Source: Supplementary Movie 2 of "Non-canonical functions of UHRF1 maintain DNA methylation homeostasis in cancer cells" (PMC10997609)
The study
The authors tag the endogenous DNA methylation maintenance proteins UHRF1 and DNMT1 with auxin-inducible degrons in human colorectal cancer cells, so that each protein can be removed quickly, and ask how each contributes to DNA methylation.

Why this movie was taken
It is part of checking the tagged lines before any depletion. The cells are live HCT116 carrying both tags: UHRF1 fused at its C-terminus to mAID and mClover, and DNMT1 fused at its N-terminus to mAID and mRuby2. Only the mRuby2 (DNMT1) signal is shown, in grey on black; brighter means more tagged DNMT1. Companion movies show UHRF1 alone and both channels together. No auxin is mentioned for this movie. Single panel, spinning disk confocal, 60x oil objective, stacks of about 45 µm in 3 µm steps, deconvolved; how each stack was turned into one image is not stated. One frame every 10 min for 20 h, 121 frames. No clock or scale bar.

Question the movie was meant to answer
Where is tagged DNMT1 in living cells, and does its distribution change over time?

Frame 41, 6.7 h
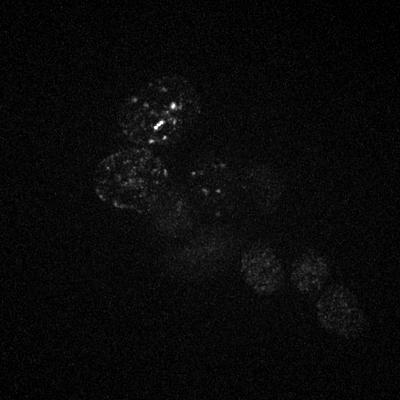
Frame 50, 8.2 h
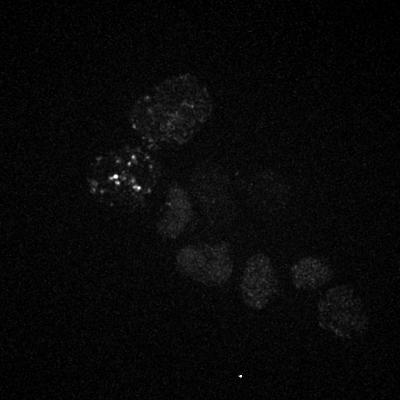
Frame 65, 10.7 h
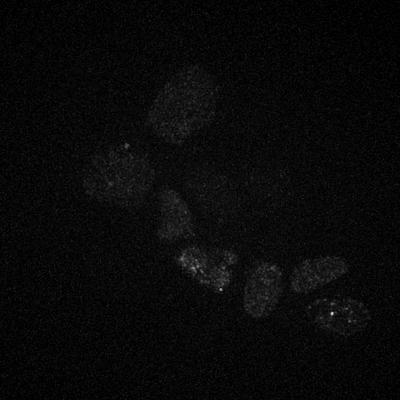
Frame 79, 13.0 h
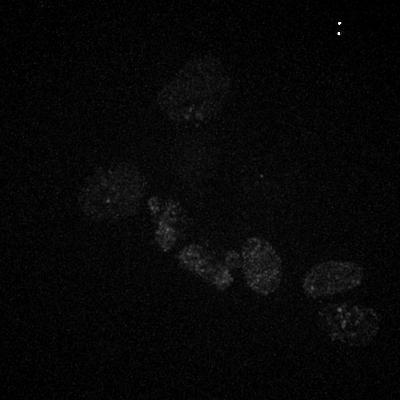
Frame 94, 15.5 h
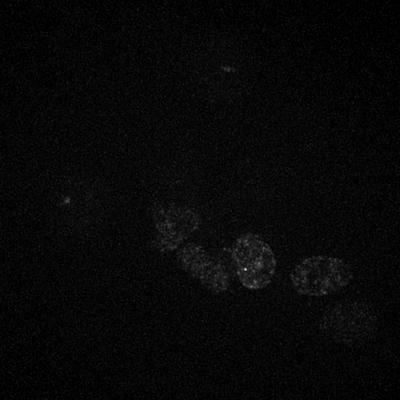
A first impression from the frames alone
Three cells take nearly the same time, about five hours, from even DNMT1 to mitosis. Seen, with times from the notes: DNMT1 is foci-free by about 8.0 h (central), 9.8 h (uppermost) and 10.3 h (the cell below), and the outlines vanish at 13.3, 15.0 and 15.3 h. The intervals are about 5.3, 5.2 and 5.0 h. The two upper-left cells were about two hours apart at peak clustering (6.3 and 8.2 h), yet only about 0.3 h apart at mitosis. The gap closes while the uppermost cell keeps a slow tail of weak foci (8.2-9.8 h). Inference: that tail may be real late replication or delayed maintenance, and a fairly fixed G2 timer may start when the last DNMT1 leaves chromatin, not when the large foci dissolve. Caveats: n=3, the central cell is dim, and the uppermost regains a few weak foci from about 11 h. The interval is also long for G2, so light or tagging stress is possible.

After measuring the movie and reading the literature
Evenly spread DNMT1 precedes mitosis by hours
In three of three cells followed from spots to division, the DNA-methylation enzyme DNMT1 lost its replication-type spots hours before the nucleus broke down, but the near-identical five-hour delay depends on how spot loss is scored, and a fourth cell without spots took at least 5.8 hours.

What could not be tested comes first: the film has no replication marker, too few cells, no lineage and no low-light control, so neither a timer nor its cause can be shown. The two tests that could be run on a fixed interval, robustness to scoring and a further cell, went against it.

The first reader saw three cells go from even DNMT1 to mitosis in about five hours, although two neighbours were about two hours apart at peak clustering. The division times are right: in UHRF1 the nuclear envelope breaks down at frame 81 in the central cell, 91 in the uppermost and 93 in the cell below. The neighbours do close their gap from about two hours to twenty minutes. The uppermost cell's weak tail of foci at 8.2-9.5 h is real: UHRF1 shares it and it survives artificial dimming.

All three of three cells lose foci hours before division. How alike the intervals are depends on the scoring. A half-fall in focus count gives 4.9-5.25 h. Other thresholds, the shared DNMT1-UHRF1 pattern and bright-focus loss mostly give spreads of 0.5 to 2 h. The central cell is too dim to time within half an hour. A few late spots return, mostly without UHRF1 in the uppermost cell but partly with it in the one below, so the last focus is not a clean event. Three values this close would arise by chance about one time in six if the true standard deviation were half an hour.

A fourth cell was missed. The large nucleus beside a small round body has no late-S foci from frame 1 and breaks down at 6.0 h. It stays the evenest nucleus even when dimmed to match the others. It needed at least 5.8 h. It may be abnormal, but it argues against a fixed five-hour value.

The best reading is ordinary: foci mark late replication and its methylation, the tail is the end of S phase, and a G2 of several hours follows. The same interval has been scored with PCNA in many cells, where G2 varied widely and sisters were alike (PMC6423720). Completion of replication is known to time mitosis (PMC6039720), and DNMT1 is known to be more mobile in G2 (PMC12873607).

The source paper reports only shared foci in S phase. Fig. 1 and Supplementary Fig. 1 and the supplementary texts searched give no timing. What remains is a small example, in three cells: endogenous DNMT1 foci may mark the end of S if weak ones are counted. Many cells with PCNA would decide.

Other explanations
1. Near-fixed G2 timer started by the last DNMT1 leaving chromatin. For: 4.9-5.25 h in 3 of 3 cells by half-fall of focus count. Against: spread 0.5-2 h by most other scorings; fourth cell >=5.8 h (possibly abnormal, so possibly delayed). A range this small among three arises by chance 18% of the time if the true SD is 0.5 h and 4.7% if 1 h, before choice of scoring. 0.06.
2. U and L are sisters or relatives, so timing agrees by inheritance. For: adjacent, similar size and brightness; sister phase durations correlate (PMC6423720). Against: origin not filmed; ~2 h apart at peak. Can coexist with the best explanation; 0.3.
3. U's tail is maintenance lagging replication. For: both proteins present. Against: no test possible here. 0.2.
4. Bleaching hides later foci. For: DNMT1 mean falls two- to threefold. Against: dimming leaves 79-86% of foci, lower-right cell shows strong foci at mean ~10, UHRF1 texture falls too. 0.1, weakest for the central cell.
5. G2 lengthened by light or tagging. Not testable; the double-tagged line grows slightly less by count (Supplementary Fig. 1D). 0.3 as contributor.

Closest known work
Nearest: PMC6423720 (Chao 2019; opened, passages): PCNA-focus loss to NEBD scored per cell at 10 min in over 100 cells per line; G2 highly variable, sisters correlated. Same interval, better marker; differs in protein and cell line. It speaks against a fixed timer.
PMC6039720 (Lemmens 2018; opened, passages): loss of PCNA foci coincides with PLK1 activation; replication completion times mitosis. Differs: no DNMT1.
PMC12873607 (2026; opened, passages): DNMT1 more bound in S, more mobile in G2; no time to mitosis.
PMC12008674 (opened, passages): gradual CDK1 activation through a several-hour G2.
PMC3307489, PMC9226383, PMC9943068: abstracts only.
Left as new: only the example that endogenous DNMT1 foci, with weak ones counted, end about 4-5 h before NEBD in three HCT116 cells.

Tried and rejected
Automatic watershed split nuclei and the first tracker jumped between dim cells; only U and L were kept, others re-measured with hand-set centres and their outlines checked by eye (sound in the frames shown, slightly ragged for the dim lower-right cell). One tight interval was tested over four measures, three smoothing windows and four thresholds and held for few. Bleaching as cause of evenness: mostly rejected. Late U spots as DNMT1 reloading: rejected for most, but 25% in U and 43% in L do coincide with UHRF1 above z=1, so not for all. Evenness of the fourth cell as a brightness effect: rejected. Lower-right cell: right-censored.

